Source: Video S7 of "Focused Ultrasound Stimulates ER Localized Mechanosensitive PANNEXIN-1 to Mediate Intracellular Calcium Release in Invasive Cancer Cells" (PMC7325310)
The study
The authors apply focused ultrasound, without contact, to cultured human cells loaded with a calcium dye, and test what the membrane channel protein PANNEXIN-1 (PANX1) does in any calcium response.

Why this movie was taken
It shows PC-3 cells, an invasive human prostate cancer line, treated for 2 days with siRNA against PANX1. Its partner, Video S6, shows PC-3 cells given a negative control siRNA. Cells carry Fluo-4 AM (grey, brighter when intracellular calcium rises). Single panel, widefield epifluorescence, 4x magnification, 1 frame per second for 240 s. The 46-MHz ultrasound is on from 50 to 200 s; its beam is about 70 µm wide at the focus, which is not marked in the frames. No scale bar.

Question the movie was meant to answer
Does calcium fluorescence change in these siRNA-treated cells before, during or after ultrasound, and if so when, where and in how many cells?

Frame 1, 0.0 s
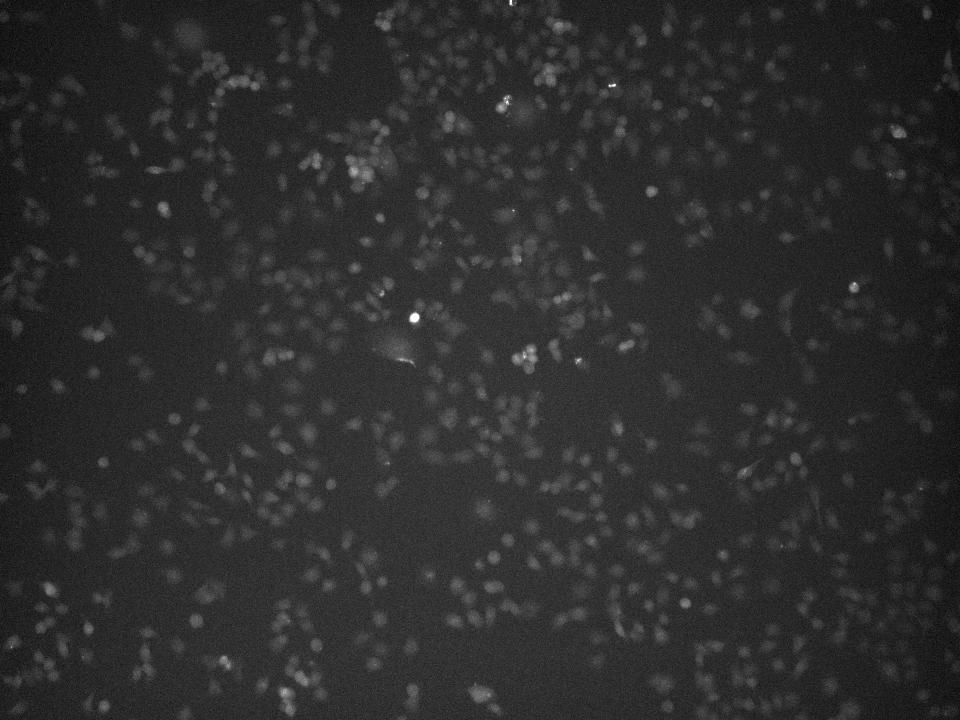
These PC-3 cells are at rest before ultrasound, holding cytosolic calcium low: pumps push it out across the plasma membrane and into the endoplasmic reticulum (ER), leaving steep gradients that any opened channel can discharge within seconds. Most of the several hundred cells accordingly show only dim, fairly even Fluo-4, as scattered single cells and loose clusters with bare gaps between them. A few rounded cells, and one very bright one, stand out; they are probably dying, leaky or heavily dye-loaded, since a single-wavelength dye cannot separate high calcium from more dye or a thicker cell, and one frame cannot show whether they are signalling.

PANX1 forms large-pore channels that in other cells release ATP, which can act on purinergic receptors of neighbours and spread calcium signals across gaps; PANX1 has also been proposed to act as an ER calcium leak. The siRNA should have lowered PANX1, though the frame cannot show how far. The ultrasound will push on only a few cells within its roughly 70 µm focus, so the test is whether those cells, and then cells beyond them, can still raise calcium with PANX1 depleted. The 50 s before onset will show how much they flicker spontaneously.

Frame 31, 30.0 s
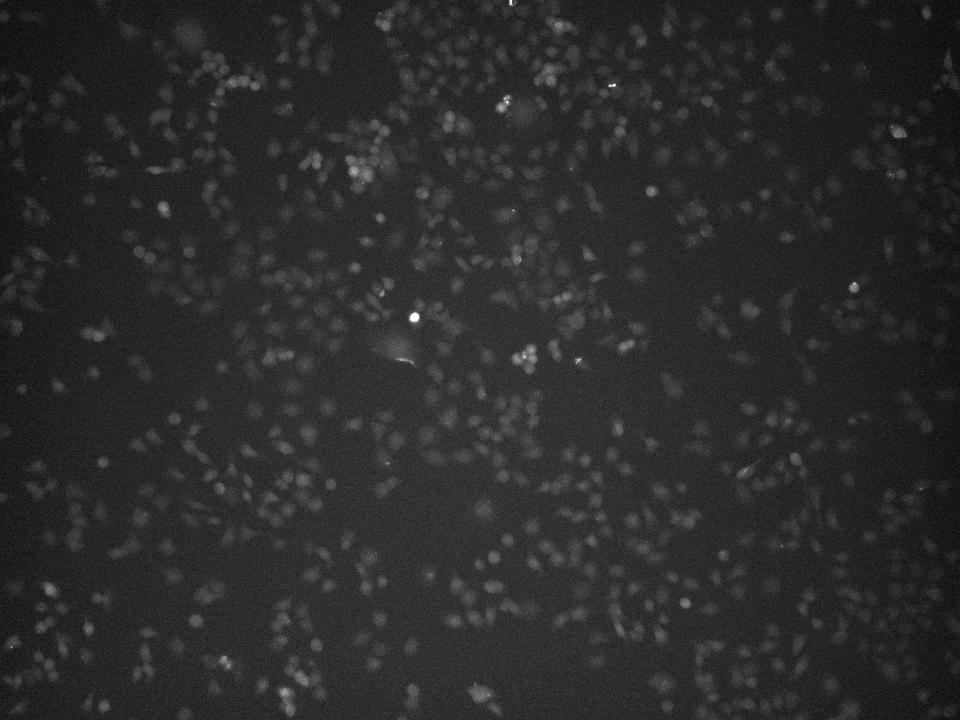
The PC-3 cells stay at rest through these first 30 s of baseline: calcium entry and leak remain balanced by the pumps, and no cell shows a Fluo-4 rise larger than the frame-to-frame noise, either alone or in a cluster. The rounded cells and the very bright one hold their brightness too, which argues against their being caught mid-transient and fits a standing difference such as dye load, cell thickness or lasting calcium overload in dying cells.

Spontaneous signalling therefore looks rare in this dish, though very brief or small flickers could escape at this magnification. That quiet cannot be credited to PANX1 depletion, because unstimulated control cells may be just as still. It does mean that a clear rise after 50 s would stand out against a flat background.

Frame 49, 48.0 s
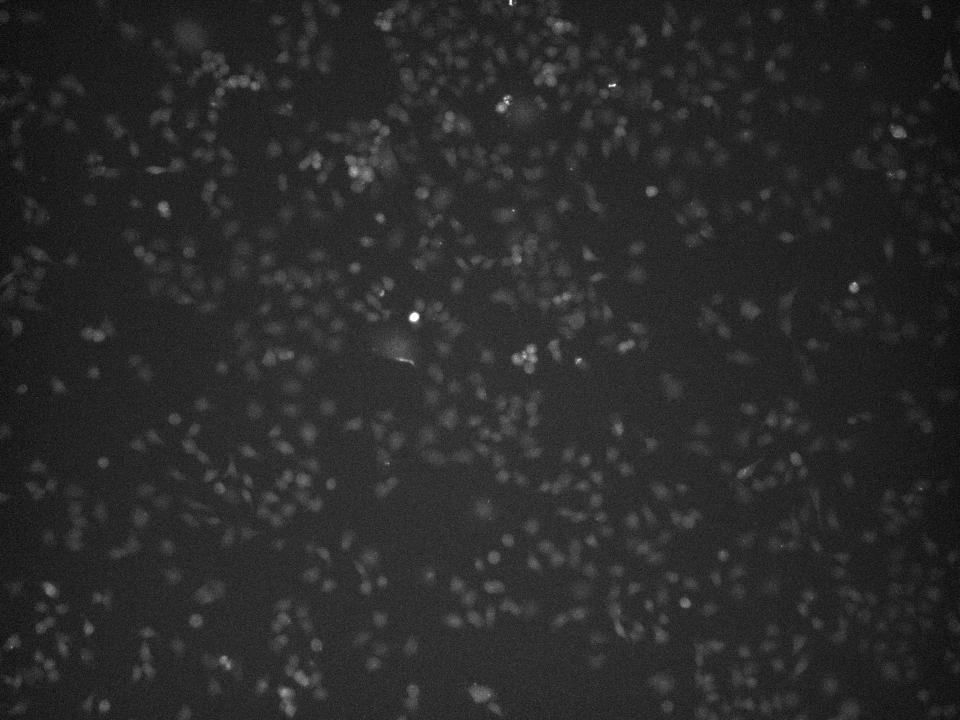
The PC-3 cells remain at rest to within 2 s of nominal ultrasound onset: no cell or cluster shows a Fluo-4 rise that outlasts the frame-to-frame noise, and the brightest rounded cells show no transient. The whole field dims by about 6% over the 48 s, but the bare gaps dim too, and the cells' signal above their surroundings falls by only 1 to 2%. Calcium entry and removal therefore look balanced; the slow dimming is more likely bleaching or lamp drift than a fall in calcium.

Two days of PANX1 siRNA has therefore left cells that keep a steady calcium level, with no sign of a progressive leak, though Fluo-4 without calibration cannot say whether that level differs from control cells. With almost the whole baseline now seen, neither illumination nor handling appears to be setting off calcium transients. A cluster that brightens soon after 50 s, especially if the rise then spreads outward, could reasonably be linked to the ultrasound; continued quiet would need the control siRNA movie to interpret.

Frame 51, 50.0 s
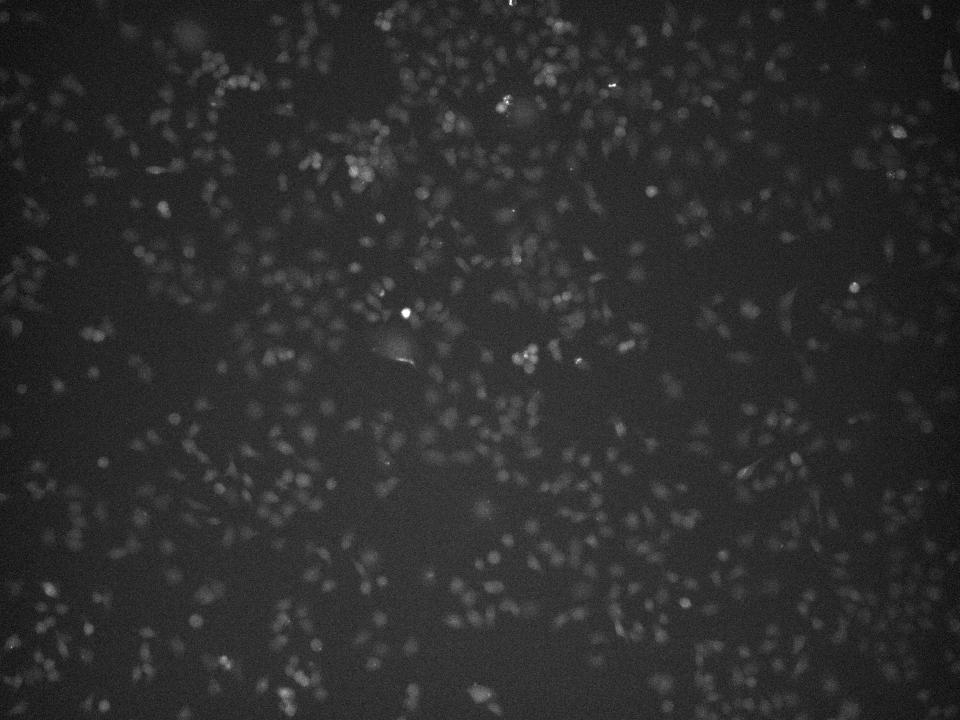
The ultrasound has probably already begun to act mechanically, but no calcium response has followed yet. The very bright rounded cell slides sideways by nearly its own diameter, mostly between 48 and 49 s and only slightly after that, while its spread neighbours stay put. Its move uncovers a dim, spread cell it had been lying over, which fits a loosely attached, perhaps dying body resting on the layer. A beam pushes on cells directly and also drives fluid flow, so such a body would move where adherent PC-3 cells are held by their substrate contacts. The flow reaches beyond the focus, so this cell need only be near it. The step comes about a second before the nominal onset. The glow of the whole field also steps up by about 8% between 48 and 50 s, unevenly and without any shift of the adherent cells, so a one-second timing offset is likelier than spontaneous detachment.

That field-wide step is seen in the bare gaps as much as over the cells, so it is not a calcium rise. The moving cell is too bright at its centre to report one, and no adherent cell nearby or farther away brightens above its surroundings. One second or so is too early to call this a failure to respond: channel opening, store release and any ATP signalling to neighbours may need longer.

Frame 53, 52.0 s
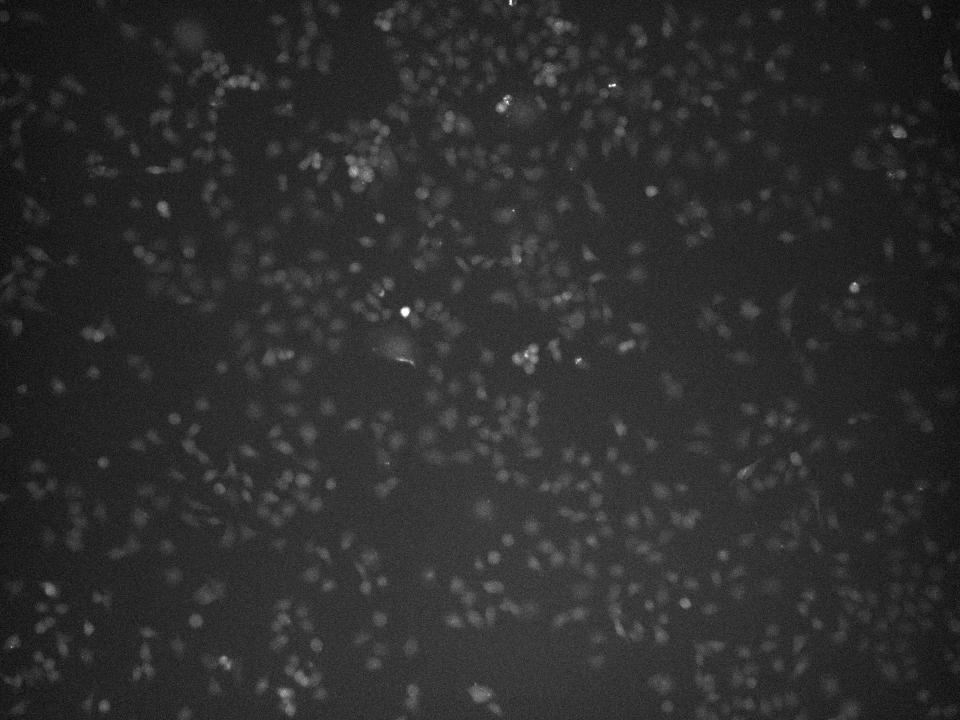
The PC-3 cells still show no calcium response 2 to 3 s into ultrasound. Fluo-4 stays level, relative to the surroundings, in the spread cells around the displaced bright cell and in the more distant clusters. If channels have opened in the focus, the calcium entering or released from the ER is too little to see over buffering and pumping, or the signal takes longer to build.

The very bright cell has slowed from its first jump to a creep of less than a tenth of its diameter each second. A free body in steady flow would drift faster, so it is probably being pushed or pulled against a loose attachment that gives way slowly. It remains intensely bright, so it did not burst and lose its dye, though its centre is too bright to reveal a modest change. The silence cannot yet be assigned to PANX1 loss, since control cells may also respond only after a delay.

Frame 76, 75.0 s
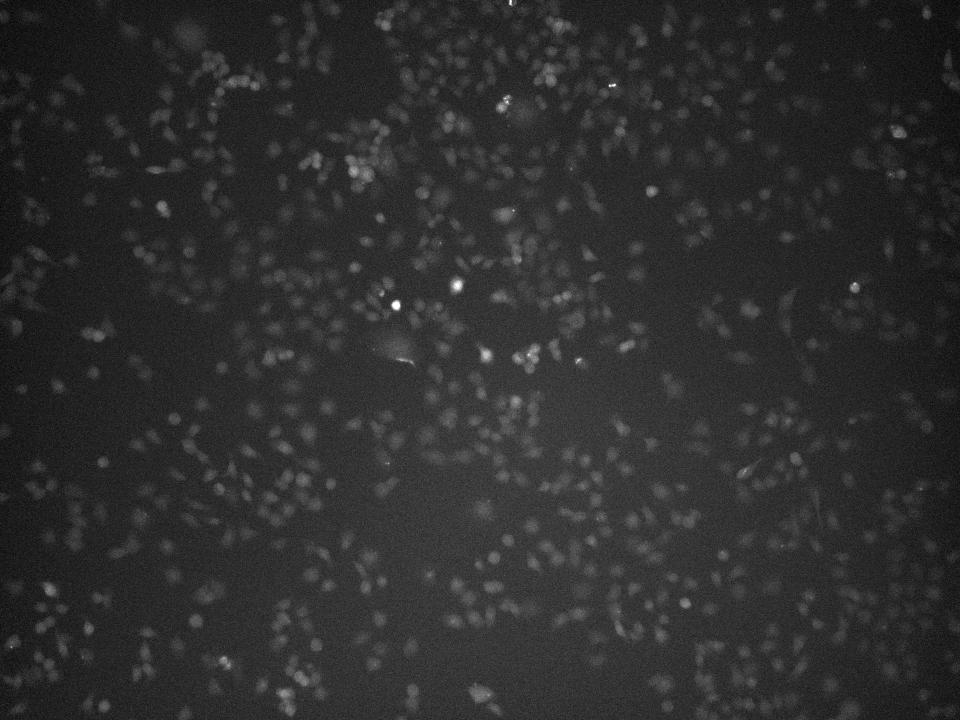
A few PC-3 cells now raise cytosolic calcium, the first response in this dish, about 25 s into ultrasound. It starts as a slow creep: one cell is already edging up from about 66 s and a second from about 69 s, before both jump between 73 and 75 s to shine strongly. At least four others brighten more weakly by 75 s. They keep their positions, so this is a calcium rise rather than bright debris drifting in. A creep that breaks into a jump fits calcium and IP3 building until ER release becomes regenerative.

The responders are separated by silent cells and bare gaps, and span about ten cell diameters or more, probably wider than the focus. That argues against direct pushing on each cell and against a simple contact-borne wave. A diffusible signal such as ATP, acting on the more sensitive cells to release ER calcium, would fit, as would flow. In earlier work PC-3 calcium waves began 5 to 25 s after ultrasound onset and crossed a scraped gap, pointing to an extracellular messenger [PMC5545605]. PANX1 depletion has not abolished responses, though residual PANX1 or another route could carry them.

The displaced bright cell has crept nearly another diameter. It is moving away from the middle of this group, as if the focus lay among the responders and flow spread outward from it.

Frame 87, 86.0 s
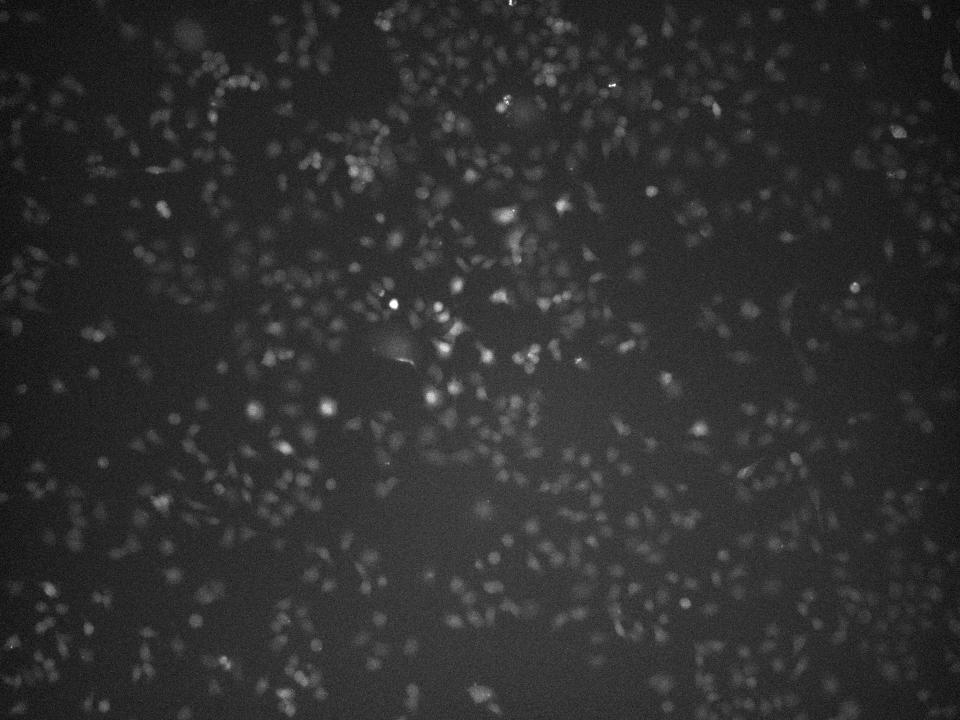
The calcium response is now recruiting PC-3 cells beyond the first responders, growing from about six cells to roughly thirty within 11 s. Most of the early recruits, at 77 to 82 s, lie near the first group, and more distant ones follow, several of them more than twenty cell diameters away. The order is loose: one cell near the field margin, about thirty diameters away, fires at 77 to 79 s, before most nearer ones, and most cells in between stay dim.

This patchy recruitment across bare gaps strengthens the case for an extracellular messenger, probably ATP, triggering ER release in cells with enough receptor. Diffusion from one small source would struggle to reach this far so quickly, so relay release by responders or ultrasound-driven flow probably helps. The early marginal cell is hard to explain even by relay and may have fired by chance or through flow. PANX1-depleted cells can therefore still spread the signal, through residual PANX1 or another route.

The two strongest early responders are already fading while later ones brighten, so their pumps are clearing calcium: these are transients, not lasting overload or membrane rupture.

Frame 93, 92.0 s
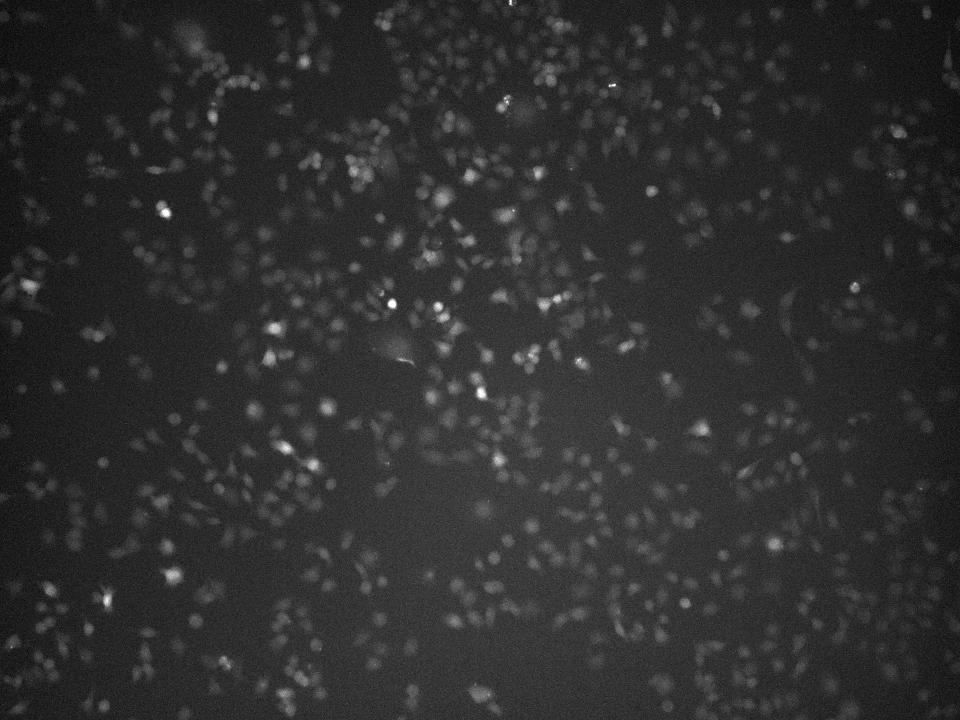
The calcium response keeps travelling outward through the PC-3 population while its centre recovers. About twenty more cells raise Fluo-4: several toward the edge of the early group by 88 to 89 s, then single cells far beyond it by 89 to 92 s, some around thirty cell diameters from the first responders and on several sides. Meanwhile many central cells that were bright at 86 s dim within seconds, as expected if pumps are clearing a brief release, probably from the ER.

That reach strengthens the case for relay or flow helping an ATP-like messenger, as passive diffusion from the focus would probably be too slow. Arrival time is not the whole story: one cell among the early responders fires strongly only at about 91 s, so cells probably differ in receptor number or threshold. Most cells, including much of the dense groups, stay dim. Whether PANX1 depletion thinned this recruitment needs the control movie.

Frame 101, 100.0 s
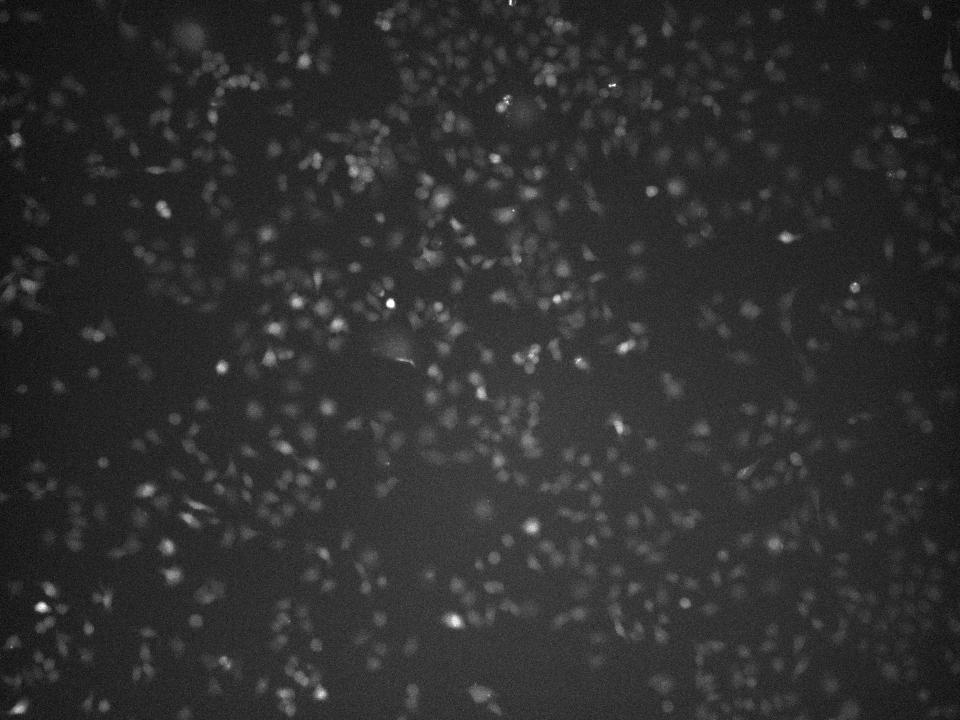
The PC-3 population is now firing cell by cell rather than as a clear outward front. Nearly thirty more cells raise Fluo-4 between 93 and 100 s, some at the far margin of the field by 96 to 100 s, but others four to six cell diameters from the displaced bright cell, where several fire only at about 94 to 99 s, after the response had already passed. Late firing so near the middle suggests that an ATP-like messenger lingers there and that cells differ in threshold, or in how fast they build IP3 for ER release.

Single transients recover: one central cell peaks at about 96 s and is clearly fading by 99 s, and many cells bright at 92 s have dimmed, so pumps still clear calcium despite continuing ultrasound. Recruitment still runs ahead, with about 75 cells raised at once. It looks lopsided, with few responders in the dense groups on the side away from the displaced cell; flow or local differences in sensitivity could explain that. Repeat firing is not evident yet, and PANX1's contribution still needs the control.

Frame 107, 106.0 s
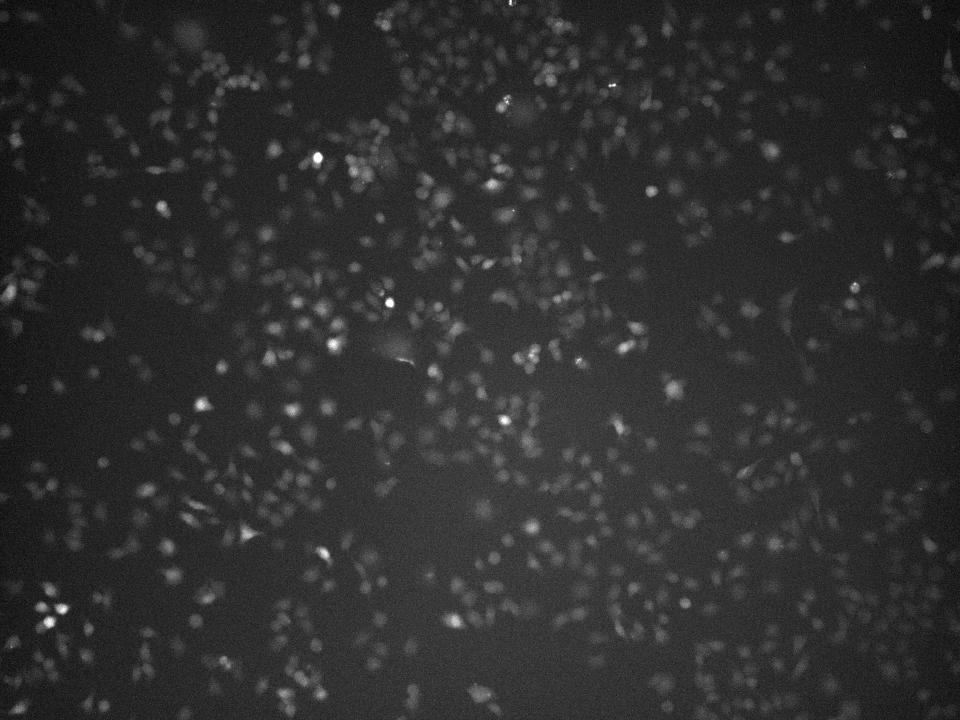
The PC-3 cells keep firing asynchronously, and recruitment still slightly outruns recovery: about 25 more cells raise Fluo-4 between 101 and 106 s, bringing the number raised at once to nearly ninety. They lie both at the margin and among earlier responders; one about five cell diameters from the displaced bright cell rises only at 104 to 105 s. Many cells bright at 100 s have dimmed, so clearance still works under continuing ultrasound.

A small far cluster shows local recruitment: one cell is already bright at 98 to 100 s, and two neighbours follow within about a second of each other at 103 to 105 s, while the first fades. That stagger of a few seconds could mean the first cell passes the signal on, by released ATP or a gap junction, or that all three meet the same messenger but reach IP3-driven ER release at different times. Because isolated cells also fire, gap junctions cannot explain the whole response; in earlier work PC-3 waves also spread before freshly seeded cells could form gap junctions [PMC5545605]. Repeat firing is still not clear, and most cells stay dim.

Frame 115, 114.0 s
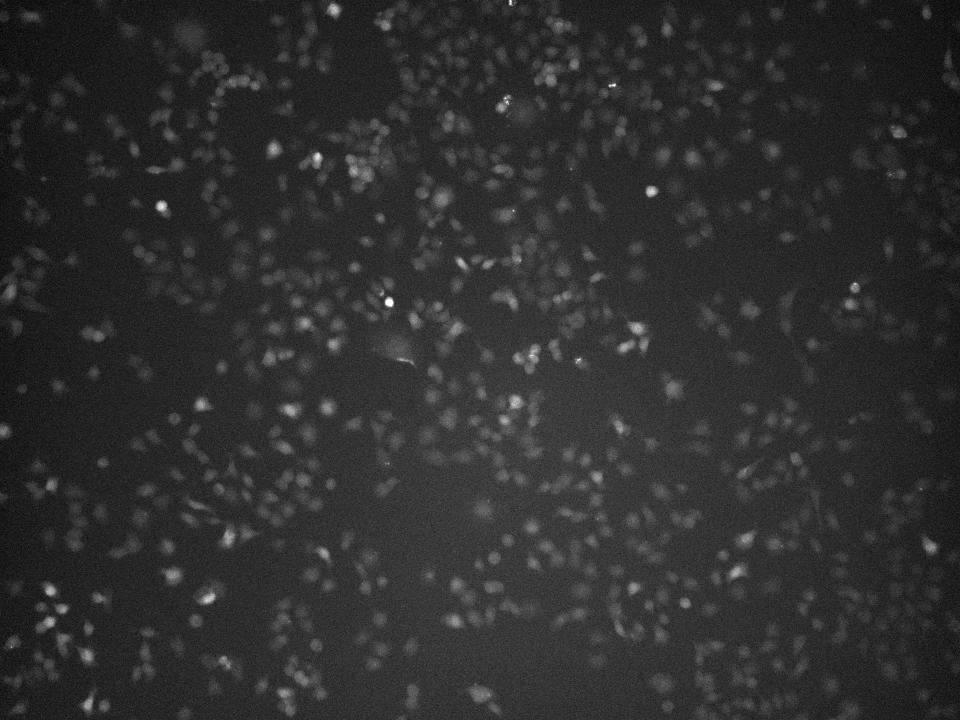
The PC-3 response is levelling off under continuing ultrasound, with clearance now just ahead of recruitment. Between 106 and 114 s nearly thirty cells raise Fluo-4, including two near each other on the side farthest from the displaced cell by 113 to 114 s, but about as many peak and decline, and strongly raised cells fall from nearly ninety to about eighty. The far cluster that fired in sequence is fading. One intensely bright cell declines smoothly from about 107 s, losing half its rise in eight or nine seconds, as expected if calcium release ends and pumps catch up.

Some cells now fire again. One of the first responders of 75 to 79 s had returned almost to rest and climbs to a second peak at 113 to 114 s, nearly as strong as its first, as the cell next to it fades. Its ER therefore still held calcium and its receptors still worked after some 35 s, which argues against lasting depletion or desensitisation in that cell. Firing beside a fading neighbour could be local relay by ATP, but repeated release in a lingering messenger would look similar.

For the population, the levelling could still mean partial store depletion, desensitisation, ATP breakdown or fewer unfired sensitive cells.

